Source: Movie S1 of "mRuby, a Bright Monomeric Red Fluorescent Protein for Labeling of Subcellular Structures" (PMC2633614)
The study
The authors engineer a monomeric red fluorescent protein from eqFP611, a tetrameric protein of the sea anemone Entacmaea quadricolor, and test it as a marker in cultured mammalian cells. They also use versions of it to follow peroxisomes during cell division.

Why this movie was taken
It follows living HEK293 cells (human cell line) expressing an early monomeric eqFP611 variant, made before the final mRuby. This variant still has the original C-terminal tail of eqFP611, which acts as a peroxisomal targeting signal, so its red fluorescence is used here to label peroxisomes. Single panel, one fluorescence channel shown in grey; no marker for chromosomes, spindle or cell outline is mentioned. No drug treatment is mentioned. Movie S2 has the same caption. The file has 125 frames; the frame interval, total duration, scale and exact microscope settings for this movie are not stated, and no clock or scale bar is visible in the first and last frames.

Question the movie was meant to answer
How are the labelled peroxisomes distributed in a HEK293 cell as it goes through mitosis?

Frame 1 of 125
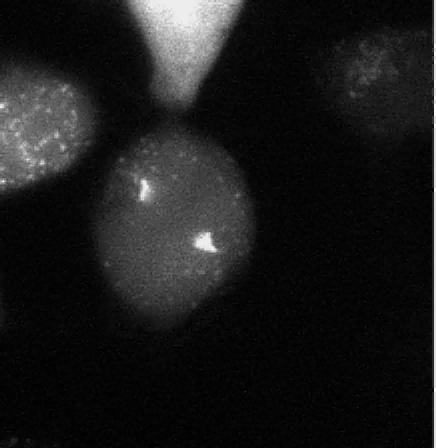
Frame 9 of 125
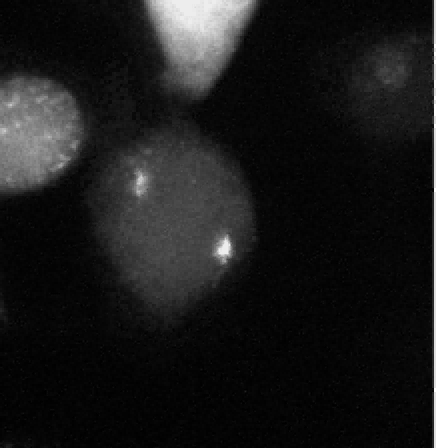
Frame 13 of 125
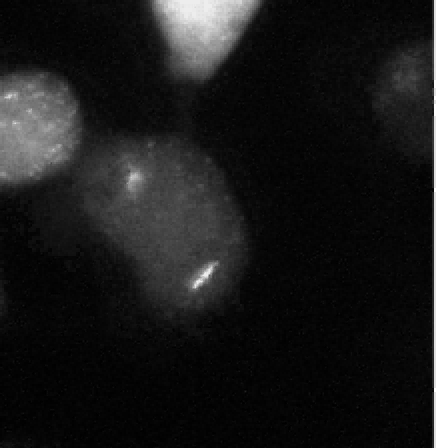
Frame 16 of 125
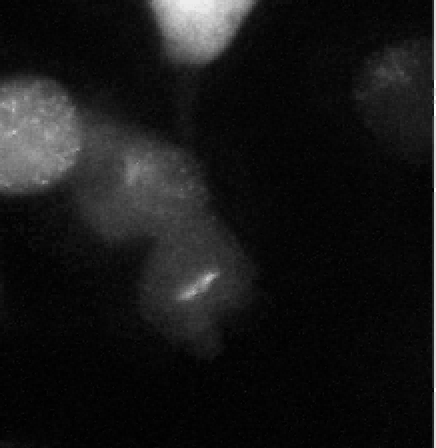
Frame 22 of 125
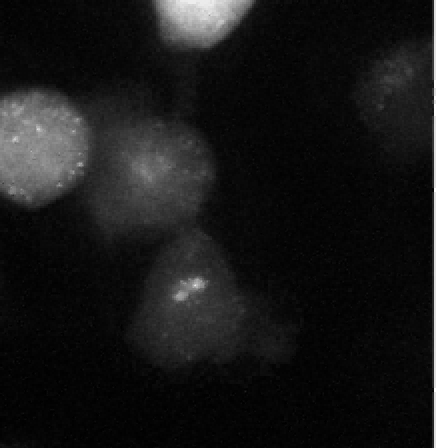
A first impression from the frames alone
Two peroxisome populations behave differently in the same mitotic cell. Seen: most resolvable punctate signal lies in two clusters, yet single puncta stay near the cortex at frame 1 and again at frames 13-16 while the clusters separate. Established: stochastic dispersal and spindle-associated inheritance have both been proposed for mammalian peroxisomes. Inference: the single peroxisomes may lack a motor or tether, be held by actin or ER, or differ in age or import load. The combination could insure against an unequal split.

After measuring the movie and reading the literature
Peroxisomes: polar clusters plus scattered singles in mitosis
In both dividing human cells filmed, most of the resolvable peroxisome signal sits in two clumps while a smaller part stays as scattered single dots, a mixture already visible in the original paper's own images and not shown here to be two distinct kinds of peroxisome.

The claim that two populations behave differently needs single organelles followed between clusters and periphery, or an age, tether or motor marker. Neither movie allows that, so the interpretation is untested.

What is seen: in 2 of 2 dividing HEK293 cells, one per movie, two bright peroxisome clusters coexist with single peroxisomes. In the main movie 17-18 puncta pass 5 SD at frame 1 with no negative-contrast peaks, and 3-8 in frames 3-16. They match between consecutive frames five times more often than chance, though most (128 of 159) have no match. Singles hold about 10% of the resolvable signal at frame 1, 2-7% later, and 13-22% in Movie S2.

Two details need correcting. Singles are present throughout, not only at the named frames. And the cortical position is partial: nearer the edge than random at frames 1 and 3, mixed or not detectable afterwards with few puncta, and absent in S2. At frames 13-16 the spots lie mostly on one flank. The loss of puncta after frame 1 is not evidence of recruitment, because a nearby cell without clusters and S2 lose puncta at the same step, as video compression would give.

I prefer incomplete gathering of one population (65%). Cluster contrast falls in both daughters after division, and in the lower daughter more single dots appear. But the upper daughter shows no rise in dots and no spread of its cluster, and in S2 the clusters fade in a way that focus drift could give. Reversibility is therefore suggested in 1 of 2 daughters, not established. A lasting peripheral subset and a marker-driven effect (about 15% each) remain open. The insurance idea is untested.

The paper's text describes the clusters and places them at spindle poles but passes over the singles. Its figures show them: scattered around the asters in HEK293 metaphase (Fig. 4B-C) and beside the clusters in HeLa, with a mostly peripheral pattern in NIH3T3 metaphase (Fig. 5). Fig. 1 shows interphase cells only; the three supplements are unrelated.

Among papers opened, a review describes polar clustering, a stem-cell study defines pools by age and another links ER to equal sharing. None compares polar and scattered peroxisomes in one mitotic cell in the passages read; the search was limited and the key PEX11b paper unavailable.

Verdict: coexistence confirmed in two cells and already displayed in the source; a second population is not shown. Photoconversion would decide it.

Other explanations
(a) A lasting, distinct peripheral population (tether, missing motor, age or import load): about 15%. For: edge bias at frames 1 and 3; RhoA/actin associate with peroxisomes in PMC2975642. Against: bias not sustained and absent in S2. Untested: identity, age, motor, tether, exchange.
(b) Marker expression drives the clumping, singles being less loaded: about 15%. For: transfected early variant with much diffuse signal. Against: with mRuby-PTS, NIH3T3 cells do not cluster in metaphase while HeLa do. In Fig. 1 the marker colocalises with EGFP-SKL in interphase dots, but EGFP-SKL is itself expressed, so this does not exclude it. No untransfected mitotic cell is available here.
(c) Optical source of the edge bias: central puncta lost in haze of a rounded cell in wide field; about 30% as the source of the bias, compatible with any of the above.
(d) Puncta purely noise or compression: under 5%. Against: 0-1 negative peaks and linking at 5 times chance. Compression does affect counts.
(e) Insurance against an unequal split: untested.

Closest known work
PMC2633614 (source, opened): nearest. Same cells and same pattern in Fig. 4B-C and 5; does not count singles or claim two populations. Left as new: only rough per-frame counts and signal fractions in two cells.
PMC6664238 (passages opened): peroxisomes cluster at spindle poles; cites Asare 2017 on PEX11b; no unclustered fraction in those passages.
PMC12033372 (passages opened): old and young peroxisomes shared unequally in asymmetric stem-cell divisions; pools defined by age, not position.
PMC13337110 (passages opened): RTN4-dependent ER redistribution needed for symmetric peroxisome partitioning in HeLa; no cluster/single comparison there.
PMC2975642 (abstract and passages opened): RhoA/actin against microtubules; no mitosis result in what was read.
PMC7966214, PMC5888202 (passages opened): trafficking background.
PMC5333555 (Asare 2017): tried, not available.

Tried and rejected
Noise or compression as sole source of puncta: rejected. Fall in puncta after frame 1 as recruitment: not accepted, controls fall too. Sustained cortical location: not upheld later or in S2. Loosening of clusters into singles as a general result: narrowed to 1 of 2 daughters by puncta count; upper daughter and S2 do not establish it. First S2 segmentation discarded, mask drifted into a neighbour; replaced by hand-placed circles. Frames 9 and 11 cluster totals discarded. Later-frame edge tests are low-powered, so they do not prove absence of bias. Individual tracking to test exchange: not feasible.

